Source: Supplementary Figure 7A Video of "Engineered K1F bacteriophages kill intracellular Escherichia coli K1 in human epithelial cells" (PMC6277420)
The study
The authors make a GFP-labelled version of phage K1F, a virus specific for E. coli carrying the K1 capsule, and use fluorescence microscopy to study how bacteria, phage and cultured human T24 urinary bladder epithelial cells interact.

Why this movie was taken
It is the live time-lapse companion to fixed-cell images of T24 cells incubated with bacteria. The bacteria are E. coli EV36-RFP, a K-12/K1 hybrid that displays the K1 capsule and expresses a red fluorescent protein (red). The text cites this movie for bacteria, without mentioning phage. Nuclei are blue, probably NucBlue Live, the nuclear dye used for live imaging. The grey channel is probably SiR-tubulin, a live microtubule probe, but the available text does not name the grey stain for this movie. Live samples were imaged at 37 °C in Leibovitz medium, on an Andor/Nikon spinning disk confocal. Single panel, 327 frames. Frame interval, total duration and scale are not given in the available text, and no clock or scale bar is visible.

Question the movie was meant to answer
Where are the bacteria relative to the human cell, and does this change over time?

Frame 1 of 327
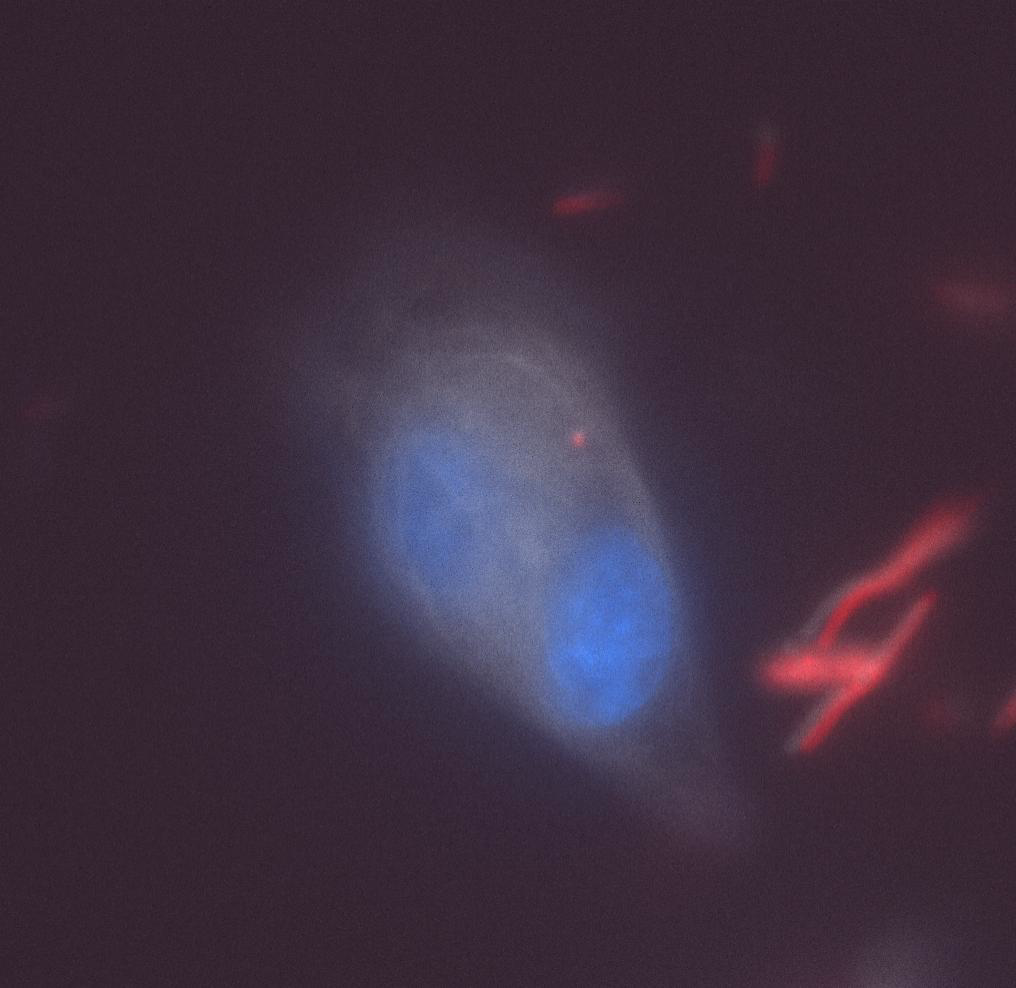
The system is a human bladder epithelial target and the K1-capsulated bacteria around it. T24 cells are a bladder carcinoma line. In other work, uropathogenic E. coli attach to urothelial cells, often through type 1 fimbriae, and are drawn in by actin-dependent uptake into membrane-bound vesicles that microtubule motors can move. EV36 carries the polysialic acid K1 capsule, whose negative charge can hinder adhesion and phagocytosis, so entry cannot be assumed. The movie asks whether bacteria stay outside, stick to the surface or lie within.

At the start, almost all of the RFP-expressing bacteria are extracellular: several long rods form a cluster beside the T24 cell, separated from it by a clear gap, with others scattered in the medium. The exception is one compact RFP spot over the cytoplasm, near the cell edge and above the sharper nucleus. It could be an internalised bacterium, one seen end-on against the surface, or RFP-containing debris; one plane cannot decide.

Two smooth, oval, uncondensed nuclei share what looks like one cytoplasm, suggesting a binucleate interphase cell, though two overlapping cells are possible. The probable tubulin signal is diffuse, with a faint arc of fibres near the edge, and the cell shows no blebbing or obvious damage.

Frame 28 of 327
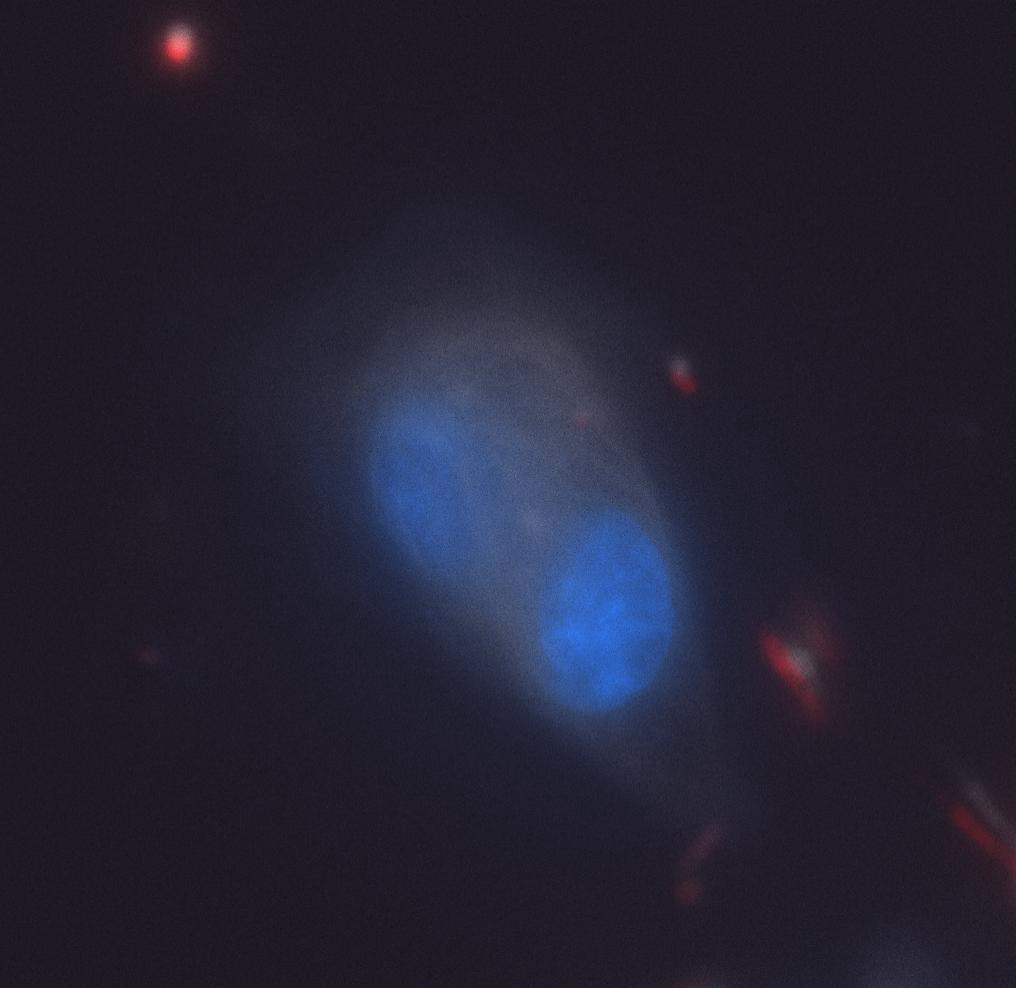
The extracellular bacteria are mobile and have not settled onto the T24 cell. The cluster beside it comes apart: the long rods swing around one another, stay joined at one end in a V, perhaps as unseparated daughters or cells stuck together, and move away from the host. A shorter rod remains close by, rotating and tilting out of focus, but the gap persists, so it shows no stable adhesion. Brownian motion, medium flow or weak swimming could each produce this. Grey ghosts offset from the RFP rods probably reflect bacterial movement between channel exposures, not host tubulin.

The compact RFP spot behaves differently, keeping nearly the same place over the cytoplasm while free bacteria turn and drift. That favours something bound to or held inside the host over a passing bacterium, but does not separate uptake from surface attachment. Its late dimming accompanies a drop in overall brightness, so it need not mean RFP loss. The host keeps its outline and two uncondensed nuclei, with no visible response to its neighbours.

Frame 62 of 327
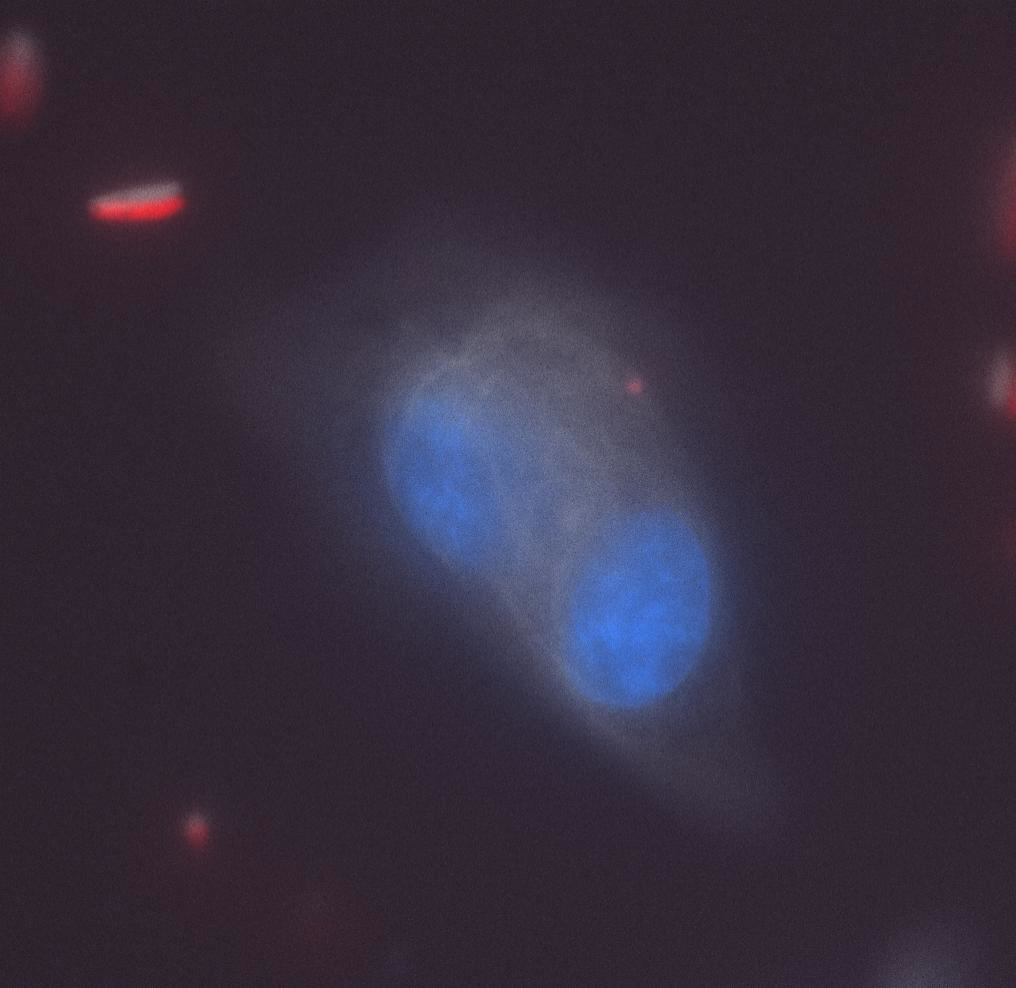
The T24 cell begins to change shape while free bacteria keep turning over around it. Thin cytoplasm pushes out to a point beyond the blurred nucleus, as a spreading lamella would, and the sharper nucleus turns about 12° on its own axis. A small focus change could make the thin margin easier to see, but would not turn a nucleus. The nuclei stay uncondensed and the cell unblebbed.

The compact RFP spot stays with the host but moves outward. Between frames 33 and 36 it jumps onto the arc of probable tubulin fibres, ending about a sixth of a nuclear length farther from both nuclei. A stage step near frame 37 then shifts nuclei and distant cell together, so it cannot explain this earlier jump. A vesicle carried along microtubules, or surface-bound material moved with the membrane, would fit. The spot remains round and much shorter than the free rods, making a fragment or RFP-containing debris as plausible as an intact bacterium.

The long rod beside the sharper nucleus swings lengthwise and leaves, the short one near the edge also goes, and another tumbles on the far side. None settles. In another bladder cell line the K1 capsule hindered attachment and invasion [PMC4468546], but too few bacteria come close here to test that.

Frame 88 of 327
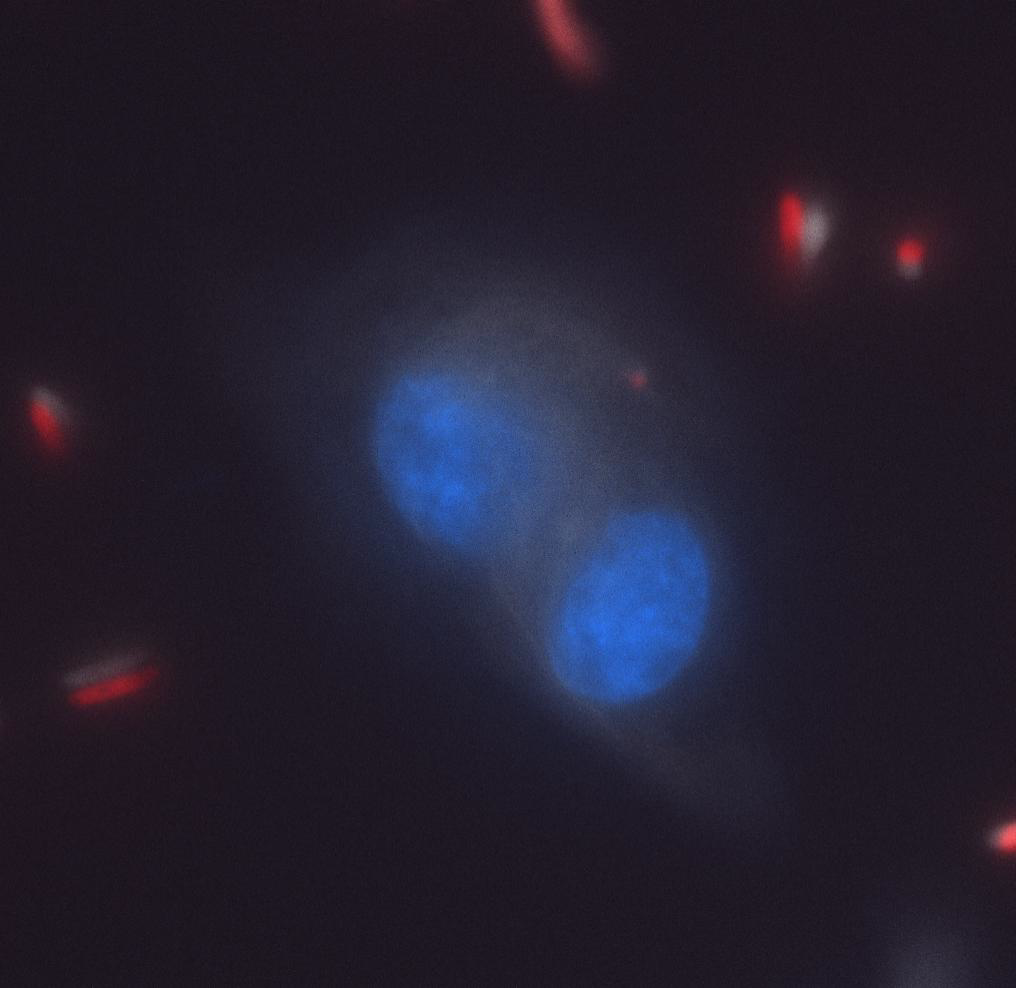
The T24 cell goes on rearranging but still gains no attached bacteria, although more now come near it. The sharper nucleus turns about another 10° on its own axis and the two nuclei move slightly apart, which fits a cell that is spreading. A rod, probably the same one throughout, turns and tilts in the medium beside the nucleus farther from the RFP spot, without closing the gap. On the other side several rods enter from the medium; two lie side by side near frame 82, then part and end foreshortened. This fits bacteria carried by Brownian motion or flow; swimming remains possible.

The compact RFP spot barely moves, so this interval adds no support for vesicle transport. Free rods become round only while tilted, whereas the spot stays round. An end-on bacterium would therefore have to be held in that pose, making a small fragment or RFP-containing debris somewhat more likely. Its steadiness still fits either surface binding or uptake.

The second nucleus sharpens as the tubulin arc fades and overall brightness falls. A focus shift with dimming, or a flattening cell bringing that nucleus into the plane, is likelier than microtubule loss. Both nuclei remain uncondensed.

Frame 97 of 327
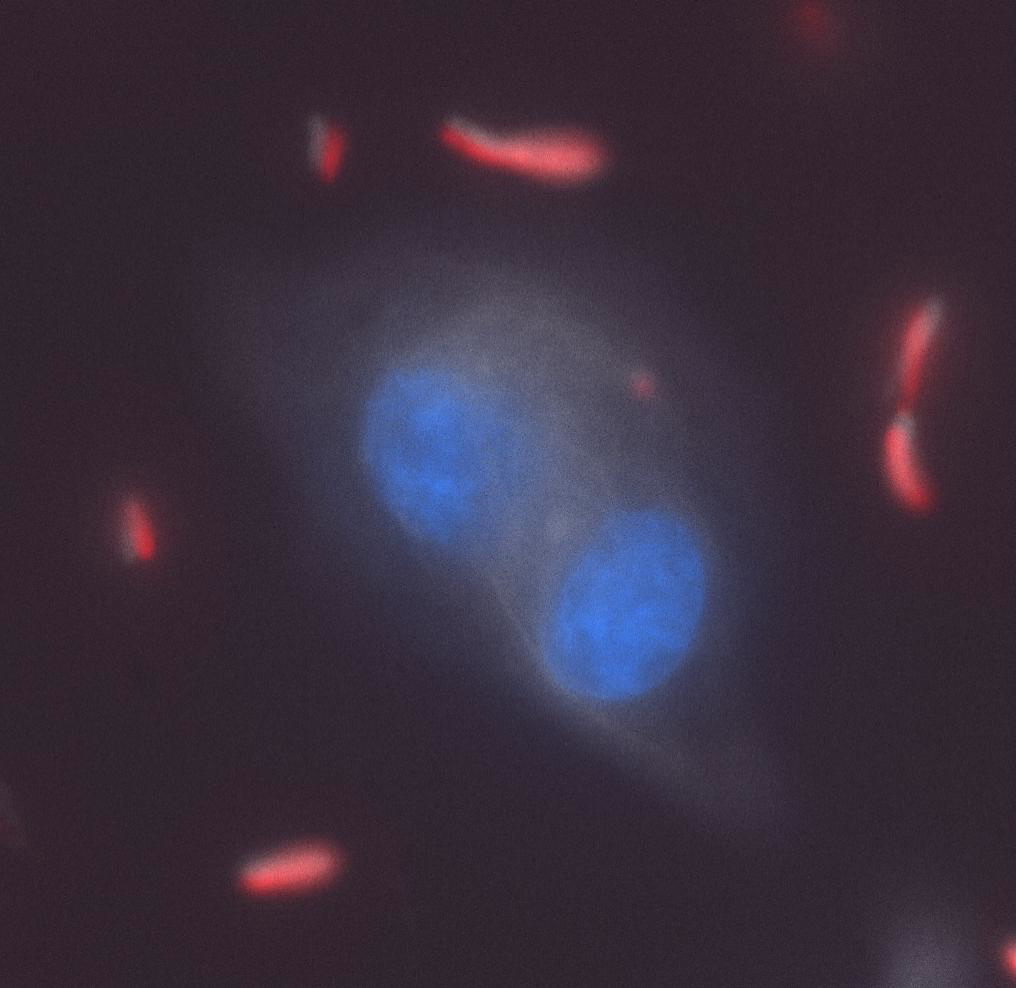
The free bacteria now meet each other rather than the host. Two rods near the RFP spot first turn independently in the medium, then come end to end and remain so as they swing into a shallow arc parallel to the T24 cell edge. Because they arrived separately, this is not a fresh division. They may have stuck briefly at their poles, or only overlap in projection. It also weakens the earlier idea that the V-shaped pair were unseparated daughters, since such pairs can arise by encounter.

A long rod swings in from the medium and turns broadside to the cell, and others tumble on the far side, but a gap persists and none is captured.

The compact RFP spot stays over the cytoplasm, shifting only slightly relative to the nuclei and blurring late, which again fits tethering or uptake. As brightness recovers, a fine probable tubulin fibre shows along the edge between the nuclei, supporting focus and dimming, not microtubule loss, as the cause of the earlier fading.

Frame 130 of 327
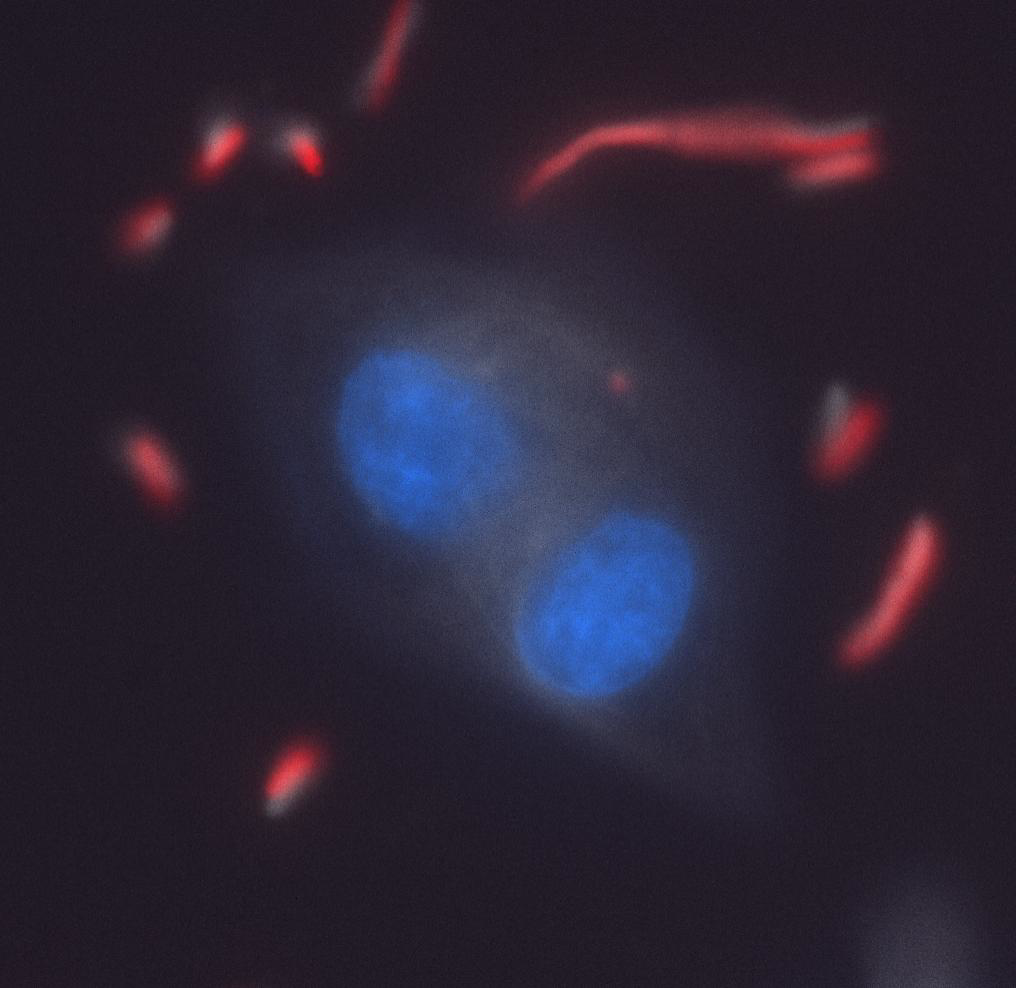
A bacterium now makes the closest encounter so far with the T24 cell, without being captured. A rod blurs outside the upper margin, overlaps the cell's edge on the RFP spot's flank around frames 110–112, comes beside the spot at 113 and swings past it with one end sharp and the other blurred. By frame 119 a blurred rod, probably the same one, lies in the medium beyond that flank. It skirted the margin rather than crossing the cell, and its tilt means overlap with the cytoplasm alone cannot show contact or uptake. The spot remains afterwards and shifts with the nuclei, which again fits tethering or internalisation. It is blurred for much of the interval while the nuclei stay sharp, so it lies slightly out of their plane.

The end-to-end pair separates at once. A much longer, curved bacterial filament then drifts in. A faint gap along it suggests a chain or an incompletely divided filament, while end-to-end contact remains possible. In other work, E. coli filament when division is blocked, but no cause is shown here. A shorter rod ends up beside its tip.

The host keeps spreading: its thin margin broadens, the nucleus below turns a further 13° or so, and both nuclei stay uncondensed.

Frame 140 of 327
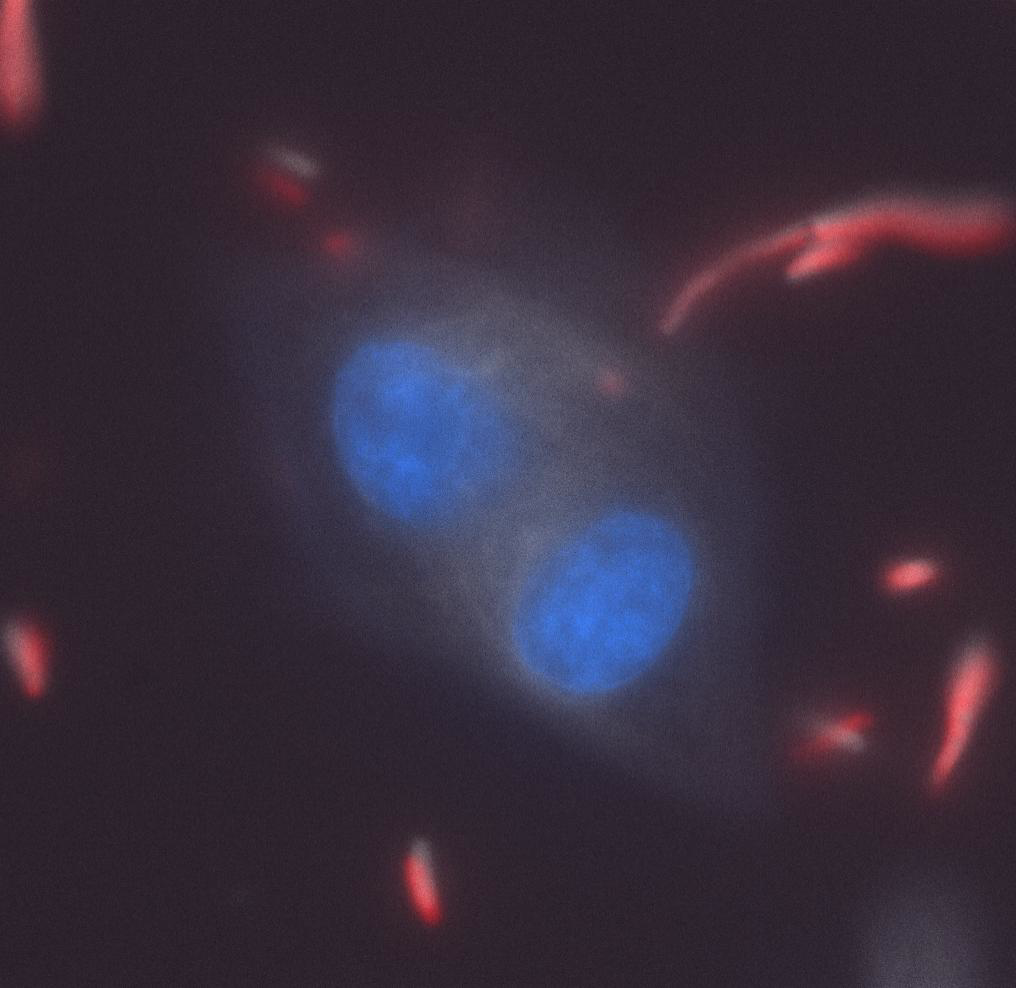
The long bacterial filament becomes the closest free neighbour of the T24 cell. It drifts across and tips, so that one end sharpens beside the faint host edge near the RFP spot while its far part blurs. This could be first contact, but one close approach does not show adhesion. The filament flexes yet keeps the same narrow gap mid-length, so the two halves travel as one. That favours a chain or incomplete division over chance overlap, although firm end-to-end sticking is still possible.

The short rod beside its tip separates and tumbles between filament and host; probably the same rod then meets the filament near the gap. It stays there while pivoting, like a branch hinged at one end, suggesting brief bacterium-to-bacterium sticking or hydrodynamic trapping rather than a true branch.

A blurred, compact bacterium lingers near the opposite upper edge of the host, too far out of focus to call attached. The RFP spot keeps its position relative to the uncondensed nuclei, so still nothing shows a new uptake event.

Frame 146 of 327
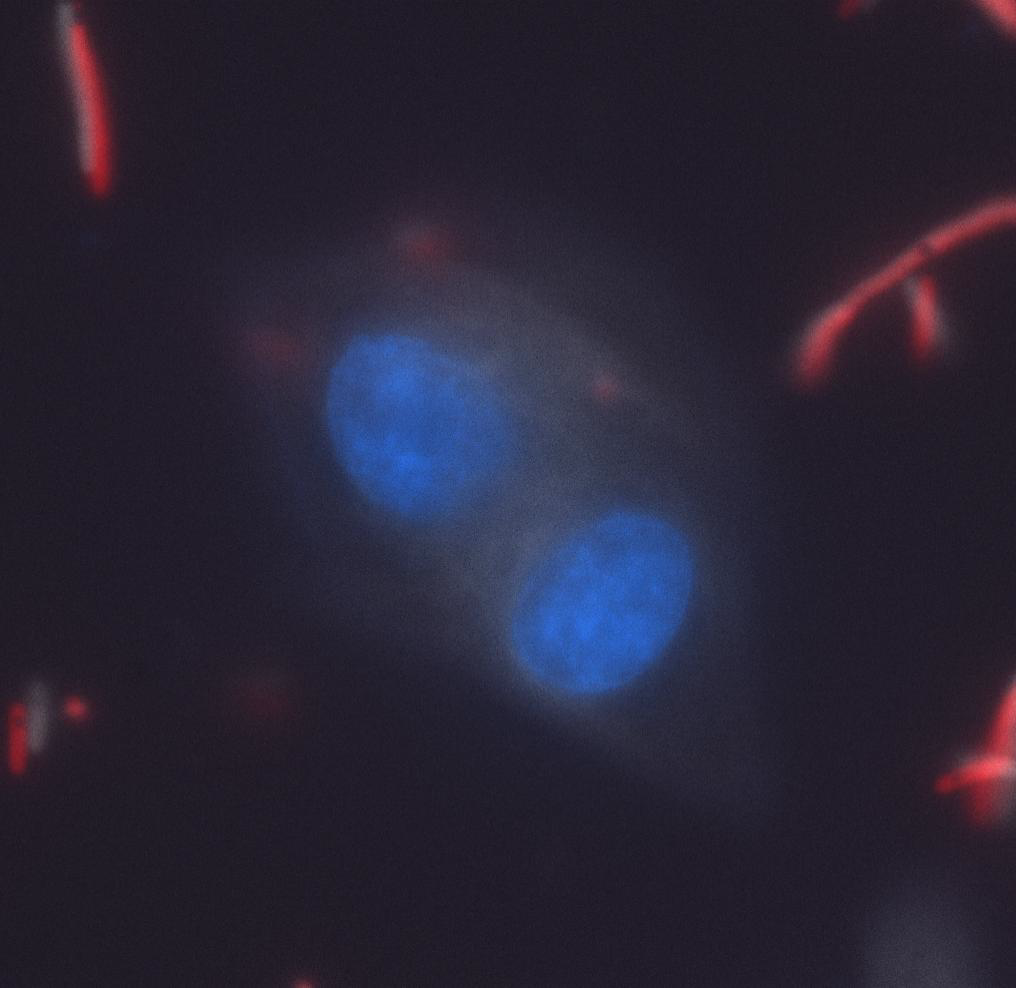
The long filament was not captured: its near end draws away from the T24 cell, widening the gap to the RFP spot. That makes the possible first contact a close pass rather than stable adhesion. The tip blurs and sharpens as it goes, so it also tilts in depth. The filament's mid-length gap persists while both halves move together, again favouring a chain or unfinished division.

The short rod stays near that gap as the filament moves, but swings from lying alongside to projecting away, at times with a visible space between them. A loose tether or entrainment in the same fluid motion fits better than firm sticking; no link is visible.

Compact, mostly blurred bacteria shift along the opposite upper edge of the host. One briefly sharpens, then blurs, and two end over its faint margin, so they are probably moving above or below the focal plane rather than attached. The cytoplasmic RFP spot stays in place relative to the uncondensed nuclei, still either internalised or surface-bound.

